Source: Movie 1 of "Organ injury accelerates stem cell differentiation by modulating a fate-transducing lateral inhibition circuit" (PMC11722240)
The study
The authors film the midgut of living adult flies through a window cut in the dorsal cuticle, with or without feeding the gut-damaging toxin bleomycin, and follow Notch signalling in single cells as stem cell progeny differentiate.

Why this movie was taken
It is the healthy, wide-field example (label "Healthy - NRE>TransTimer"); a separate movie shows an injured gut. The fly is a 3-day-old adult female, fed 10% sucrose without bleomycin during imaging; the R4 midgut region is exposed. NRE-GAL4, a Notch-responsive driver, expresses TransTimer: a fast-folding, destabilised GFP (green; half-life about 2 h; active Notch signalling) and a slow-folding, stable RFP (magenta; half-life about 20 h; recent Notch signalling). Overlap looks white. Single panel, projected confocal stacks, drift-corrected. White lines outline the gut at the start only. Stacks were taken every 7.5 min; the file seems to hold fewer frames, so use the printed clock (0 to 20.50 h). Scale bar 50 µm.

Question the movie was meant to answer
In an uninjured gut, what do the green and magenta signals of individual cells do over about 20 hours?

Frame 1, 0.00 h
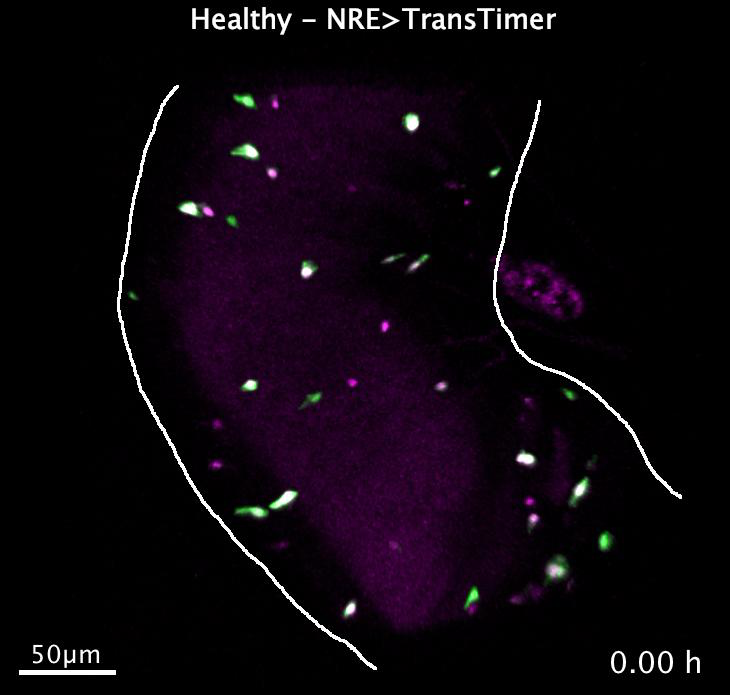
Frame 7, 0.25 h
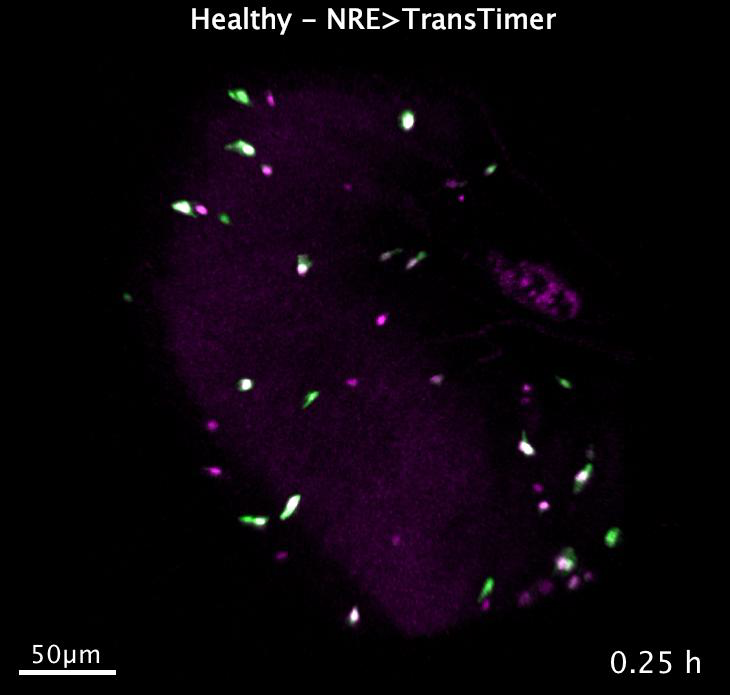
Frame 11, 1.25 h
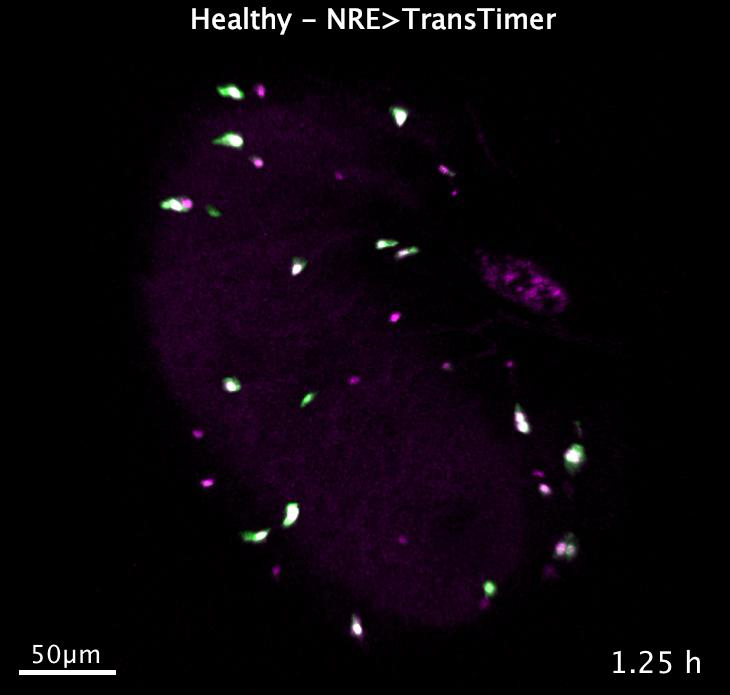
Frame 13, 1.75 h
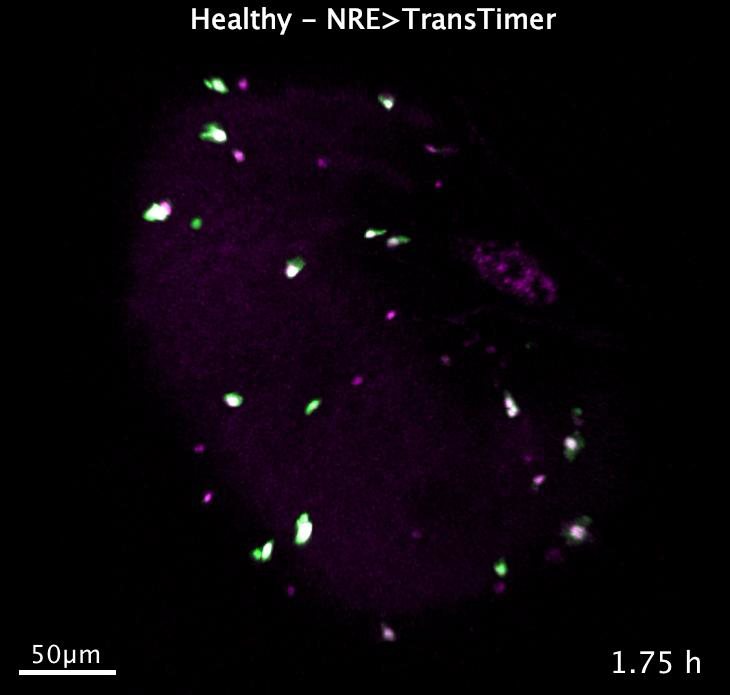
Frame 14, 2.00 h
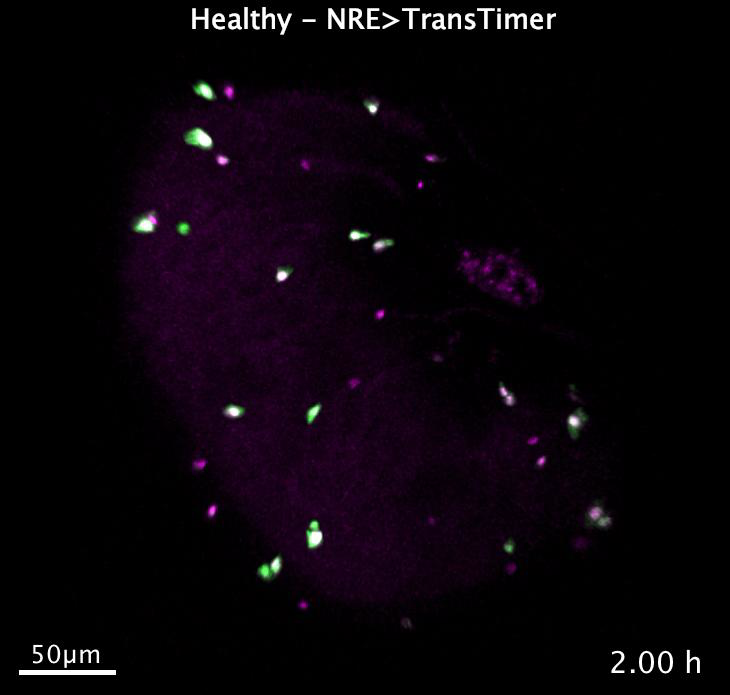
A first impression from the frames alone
An RFP-only cell begins between two Notch-active cells of different age, then lies beside only the older one. Seen: at 0 h three cells form a short row: double-positive, RFP-only, GFP-only. Over about 4 h the RFP-only cell comes into projected contact with the double-positive cell, while its projected gap to the GFP-only cell roughly doubles. The GFP-only cell's reporter nevertheless keeps rising. Inference: one RFP-only cell, perhaps the Delta source, may have signalled to two successive daughters. If so, the younger response keeps strengthening without visible contact, so it either no longer needs contact, uses thin processes, or receives Delta from an unlabelled cell. Wall rotation could produce some of the spacing change, and kinship is unknown.

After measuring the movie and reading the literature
Gut cell's Notch signal rises without visible contact
In one healthy living fly gut, one young cell's Notch reporter kept brightening for hours while its two nearest labelled neighbours in the row were too far away for their cell bodies to touch it, which resembles a case the same laboratory published in 2018 and could simply mean that an unlabelled stem cell was touching it.

This report concerns one triplet in one gut. The tests that would establish who signals to whom (3D cell surfaces, a label for all progenitors, Delta staining, lineage tracing) cannot be run on these projected movies.

Three cells lie in a row near the gut edge: a bright double-positive cell (D), a small RFP-only cell (R) and a dim GFP-rich cell (G). The projected R-G distance grows from 12.8 to about 26 µm over 5 h while G's green signal rises. The close-up Movie 4 shows the same cells and the same change.

Three parts of the first description need narrowing. R was not in visible contact with G: the gap was at least 5.4 µm, with no green bridge. R did not newly join D: D's green process already reached R at 0 h, and their centres approached to 4-5 µm and went back to about 9 µm by 6-11 h. And much of the spreading is shared by the tissue: D-G grew 1.37-fold, and four neighbour distances grew 1.26 to 1.4-fold. Against a purely shared change, a fifth distance barely changed (1.06-fold), and R-G doubled, with R's relative position shifted lastingly. Movement and lost depth cannot be separated here.

One claim survives projection, for this one cell. Projected distances cannot exceed true ones. R-G passes 15.5 µm at about 1.1 h in Movie 4 (1.75 h in the main movie), and D-G exceeds it in every printed frame. Progenitors that far apart, measured between nuclei, were separated in earlier work. G's GFP still rose 2.4 to 3.5-fold by 10-12 h, unevenly. So the bodies of R and D were probably not touching G while its reporter rose.

The cause is untested. A stem cell that never activated Notch would be invisible here, fine processes would be missed, and GAL4 delays the readout. R is a poor candidate sender: RFP-only marks past Notch activity, and GFP in G was flat while R was nearest. R's own RFP fluctuates too much to date its Notch history.

The paper boxes G as Cell 1 and D as Cell 2, with R visible beside it, and plots G's and D's reporters. The passages and supplements I read do not discuss the triplet. In 2018 the same laboratory reported that sibling contact does not correlate with Notch activation; in 1 of 36 siblings the reporter climbed through probable separation. What remains new is one more such cell, of unknown kinship.

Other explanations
The first three concern signalling, the last two concern spacing and measurement; they overlap and do not sum to 100%.

1. R is the Delta source that signalled to D and then G (the reader's idea): about 5%. For: R lies between them at 0 h and stays small. Against: edge gap at least 5.4 µm without a visible bridge; RFP-only marks past Notch activity, not Delta; GFP in G was flat while R was nearest. RFP-only cells were not enriched within 12 µm of GFP+ cells in any of 10 frames from 2 movies: main 5-11% against 13-28% by permutation; injured 0-42% against 19-37%, the one frame above chance (42% against 29%) having p=0.21. This detector can miss merged touching cells such as R, so it is weak.

2. Ligand no longer needed, or reporter lag through GAL4: about 20%. For: GAL4 delays output. Against: dGFP half-life is about 2 h, so a roughly 10 h rise needs long perdurance.

3. Thin processes from R or D: about 10%. None is seen at x5 green; sub-resolution filopodia are not excluded.

4. Rotation/projection alone explains all spacing change: about 35%. For: shared strain and coordinated brightness changes. Against: R's lasting shift and the unchanged A-T distance.

5. The whole GFP rise is a depth or display artefact: under 5%. The authors' segmentation trace in Fig 4f also rises. Part of the 1.5 h step probably is artefact.

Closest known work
NEAREST: PMC6277200 (Martin et al 2018, eLife; opened by passages). Same: Windowmount live imaging and a Notch-responsive GBE-Su(H) reporter. In 18 newborn sibling pairs, 8 separated for at least 1 h and 6 apparently permanently. 1 of 36 siblings (Pair L) showed persistent activation, and its reporter climbed to threshold even as the two probably lost contact; the authors conclude activation does not correlate with sibling contact. Differs: known siblings, all progenitors labelled, 3D distances, no RFP-only third cell. LEFT AS NEW: only one more cell, of unknown kinship, with a two-colour reporter and a longer (20 h) record.

PMC5510897 (2017; opened by passages): progenitor contact is remodelled and extended contact favours Notch signalling and faster differentiation. Fixed tissue, regeneration.

PMC8546075 (FlyVAB; opened, search terms gave no match; abstract only otherwise): days-long tracing with a Notch reporter.

PMC9578704 (not opened; abstract): explant lineage imaging.

PMC11722240 (source; opened): plots both reporter courses.

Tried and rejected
- Enrichment of RFP-only beside GFP+ cells: none in 10 frames of 2 movies; merged cells may be missed.
- Visible bridge between R and G: none.
- Gap against GFP over 0-5 h: rho 0.52, but time alone gives 0.59, so not evidence of a link.
- Fading of R as proof of long Notch silence: rejected. R's RFP is not monotonic (about 16,600 at 0 h, 25,000 at 1-3 h, 13,300 at 9-11 h, 19,200 at 15-17 h, 12,300 at 18-20.5 h; 7,400 in the last frame), and its brightness includes depth changes and spill from D.
- Gut-edge distance: noisy, frame 1 spoiled by the drawn outline; not used.
- The Movie 4 automatic track fails after about 7 h; not used beyond that. Neighbour tracks fail after about 7 h too.
- In a check the printed GFP and RFP labels for cell G are swapped; the column order from a check was used.

